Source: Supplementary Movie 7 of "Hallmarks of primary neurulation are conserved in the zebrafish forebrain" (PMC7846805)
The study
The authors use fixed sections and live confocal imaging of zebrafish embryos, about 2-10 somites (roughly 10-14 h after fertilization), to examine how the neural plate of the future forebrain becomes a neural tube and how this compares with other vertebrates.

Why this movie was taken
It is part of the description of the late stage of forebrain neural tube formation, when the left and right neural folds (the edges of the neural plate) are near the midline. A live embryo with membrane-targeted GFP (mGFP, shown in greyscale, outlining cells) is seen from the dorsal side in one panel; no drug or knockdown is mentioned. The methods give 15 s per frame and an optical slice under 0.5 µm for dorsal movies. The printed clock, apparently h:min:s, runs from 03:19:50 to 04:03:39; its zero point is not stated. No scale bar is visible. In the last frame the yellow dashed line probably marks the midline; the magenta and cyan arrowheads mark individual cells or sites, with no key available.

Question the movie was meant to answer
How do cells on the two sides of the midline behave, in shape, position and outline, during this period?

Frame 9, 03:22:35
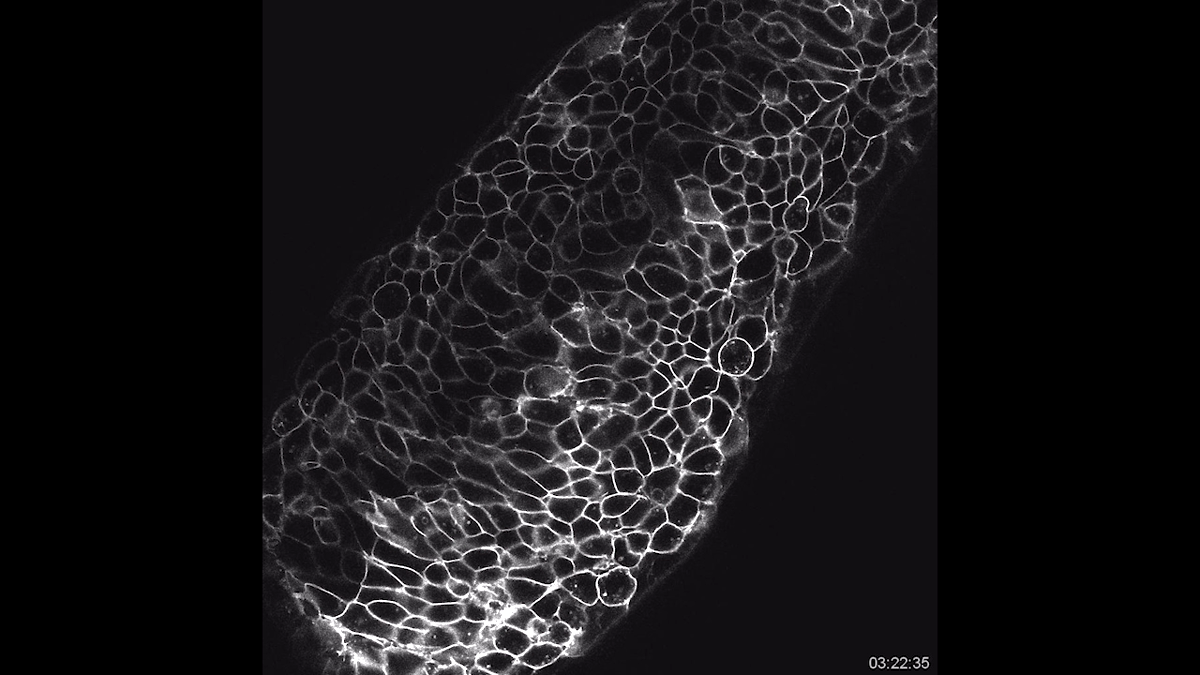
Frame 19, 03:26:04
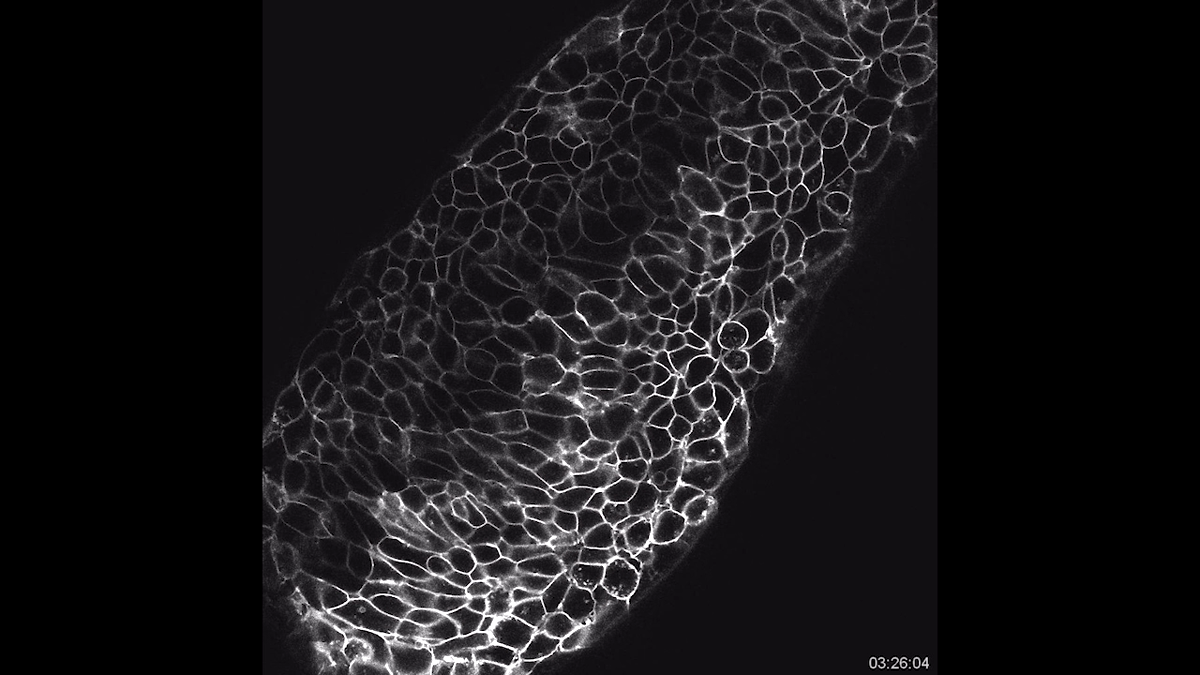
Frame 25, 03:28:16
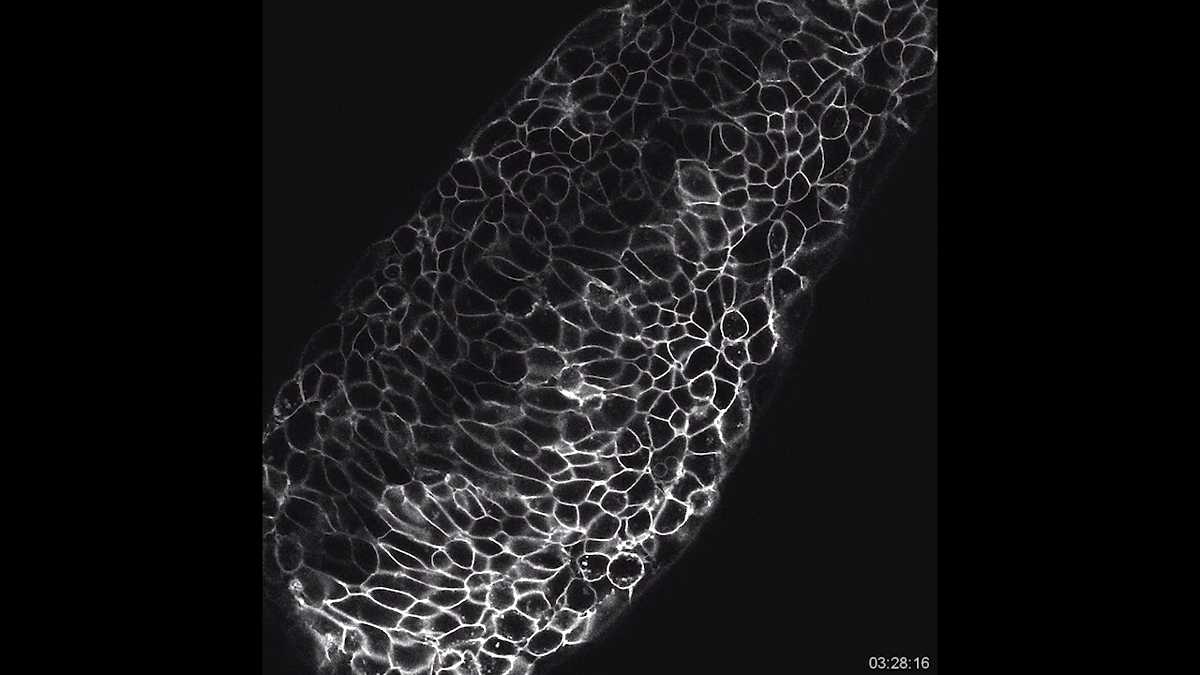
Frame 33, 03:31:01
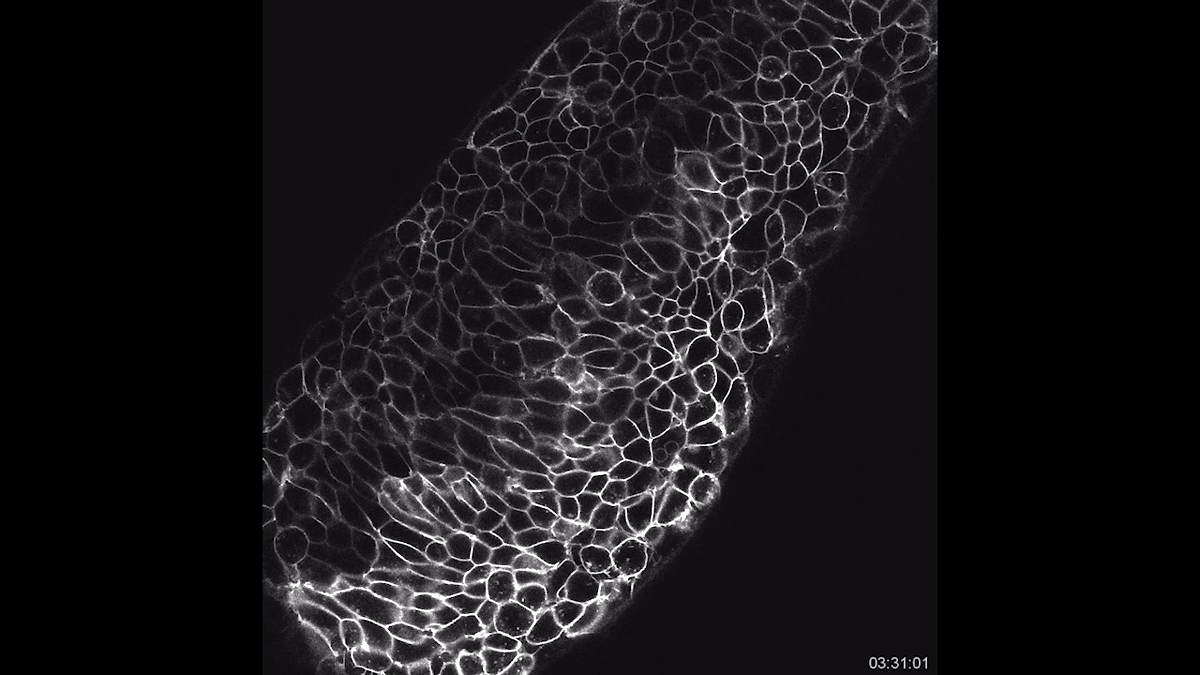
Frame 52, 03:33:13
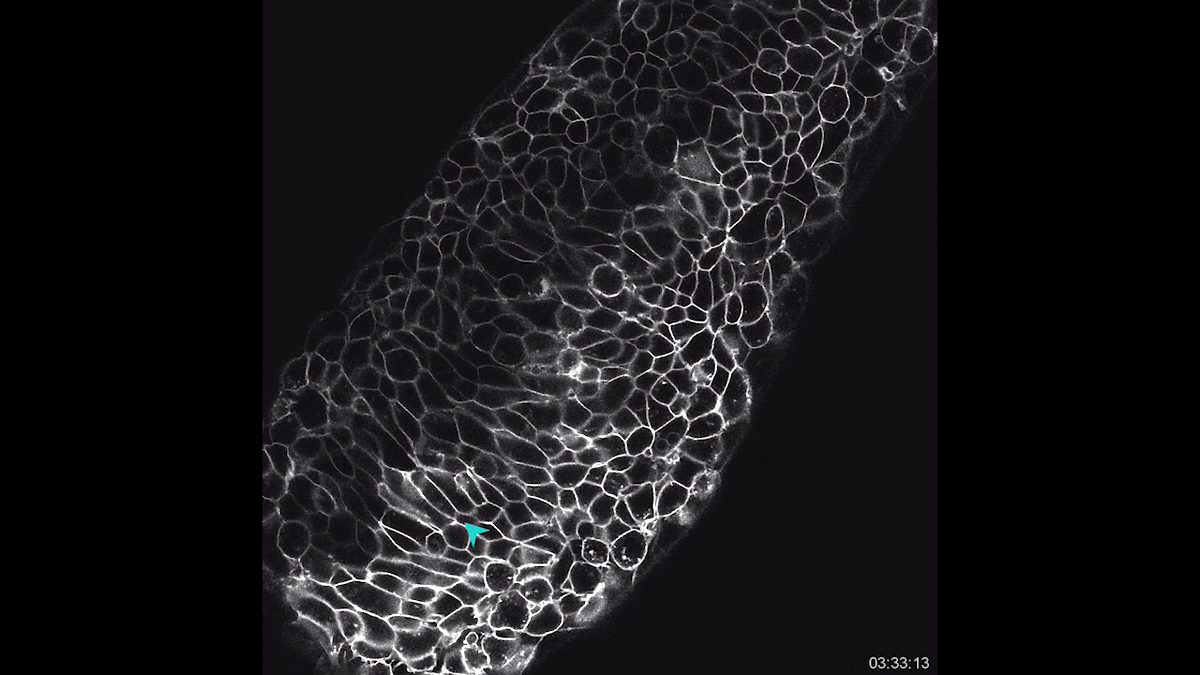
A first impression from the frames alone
Medial ends protrude over the opposite side in repeated short bursts at nearly the same place. Seen: a tapered tip, finger, spike, hooked spike, tuft and membrane loop appear and withdraw at one midline site around frames 5-9, 19, 26, 55-64, 68-72, 80-85, 95 and 109-114. Each lasts from about one to a few minutes, with several minutes between many of them. Inference: protrusion may be pulsatile, perhaps linked to actomyosin pulses or to cycles of contact and release. The repeats could be irregular, and some may be membrane passing through the slice. Protrusions from dim cells over bright ones would be missed.

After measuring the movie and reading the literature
Restless cell tips cross the brain midline irregularly
As the two halves of the fish forebrain join, the ends of two neighbouring cells in one filmed embryo repeatedly push across the midline and pull back or change shape, but no rhythm could be detected and crossing protrusions had already been reported from this same movie.

In the zebrafish forebrain the left and right neural folds meet and their cells slide between one another before a clean midline appears. The first reader saw strongly labelled cell ends pushing over the dim opposite side in short bursts at nearly one place, and suggested pulsing.

First, what could not be tested: the movie is one slice of one embryo with only a membrane label, so protrusion cannot be fully separated from membrane leaving the plane, and actin, myosin and contact are not seen. The two other movies opened do not show this stage with the needed contrast.

The extensions themselves are visible. After removing frozen frames (116 distinct, usually 22 s apart) and following the drifting tissue, bright membrane enters dim territory, changes shape and withdraws. 'Short bursts at one place' is wrong in detail. Two tip positions lie about 22 px apart, with about five episodes by eye. One carries a tapered foot for about 6 min, fading as a sheet to about 10 min, then hooks and a bright loop, and later a fan-like ruffle. The other is blunt at first, then carries a spike and ruffle almost continuously for 8-10 min (frames 50-78).

No rhythm was found. The 8.8-min spectral peak is no stronger than correlated noise (p=0.13-0.94), and a control inside the bright cells peaks at the same value. The test recovers most simulated regular pulses but few irregular ones, so loose recurrence remains possible.

Two attractive additions did not hold up. Alternation between the tips is weak, with p below 0.05 in 7 of 9 related settings but 0.08 and 0.23 in the others. Late quieting is not specific: the control region falls more than either tip. Focus is not excluded: tip area does not follow interior haze (r=-0.07), yet tip changes share some variance with whole-image change (r=0.31).

The source paper made this movie to show filopodia crossing the midline and transient interdigitation, and Fig. 8b marks this group of cells. It gives no protrusion timing in the passages read, and in review the authors agreed that strong conclusions about dynamics could not be drawn. The nearest other paper opened, PMC12509490, reports highly dynamic medial protrusions in the hindbrain plate.

The best reading is ordinary irregular protrusive activity, already known in kind; only rough durations at two tip positions are added. Fast z-stacks of mosaic membrane and F-actin over many tips would settle timing and mechanism.

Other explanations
1. Focus or slice artefact (about 15% as sole cause; probable contributor). For: strong early grazing-membrane haze, the left foot fading to a sheet in frames 20-30, and r=0.31 between tip change and whole-image change. Against: tip area does not follow interior haze (r=-0.07; steps -0.09) or far background (-0.16; 0.07), and spikes and loops change shape within 1-3 frames. Not decisive without z.
2. Actomyosin-linked pulsing (about 5%). The source reports 45 s median apical oscillations at an earlier stage; hindbrain cells oscillate with 2-3 min periods. Sampling at 22 s is at the limit for 45 s cycles, and no myosin or actin is imaged.
3. Contact-and-release cycles (about 5%). Compatible with transient interdigitation, but the dim partner's membrane cannot be separated.
4. Frame freezes or drift mistaken for pulses: rejected; events persist in distinct, tracked frames.

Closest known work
Nearest: PMC7846805 (source, opened): same cells, same crossing protrusions and eventual retraction; no timing of repeats found.
PMC12509490 (opened): zebrafish hindbrain neural plate, extremely dynamic, medially polarised filopodia and lamellipodia, less polarised near the midline, plus separate area oscillations of 2-3 min. Differs in region, earlier stage and actin label; no repeat timing at one tip in the section read.
PMC4717579 (opened, passages): medially oriented protrusions in converging neural plate cells, polarity needing microtubules; earlier stage.
PMC3623869 (opened, passages): interdigitation across the fish midline; no protrusion timing.
PMC10659374 (opened, passages): forebrain fold-and-fuse; cites earlier filopodia only.
PMC4846376 (title and abstract only): mouse neural fold protrusions.
Left as new: only a rough description of durations and irregular repeats at 2 tip positions.

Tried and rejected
Leading-edge kymograph: threshold-sensitive, used only to locate tips. First tracking script failed on a library argument and was rewritten. Periodicity: no support, with limited power for irregular pulses. Tip alternation: tested against AR(1) surrogates, weak and setting-dependent. Tip-specific late quieting: rejected, since the bright-body control falls more (30.2 to 12.0) than either tip. Focus: no link to haze, but no z-stack. Peak counts depend on prominence; two annotated freeze frames were interpolated. Pixel size is not secure, so lengths stay in pixels.

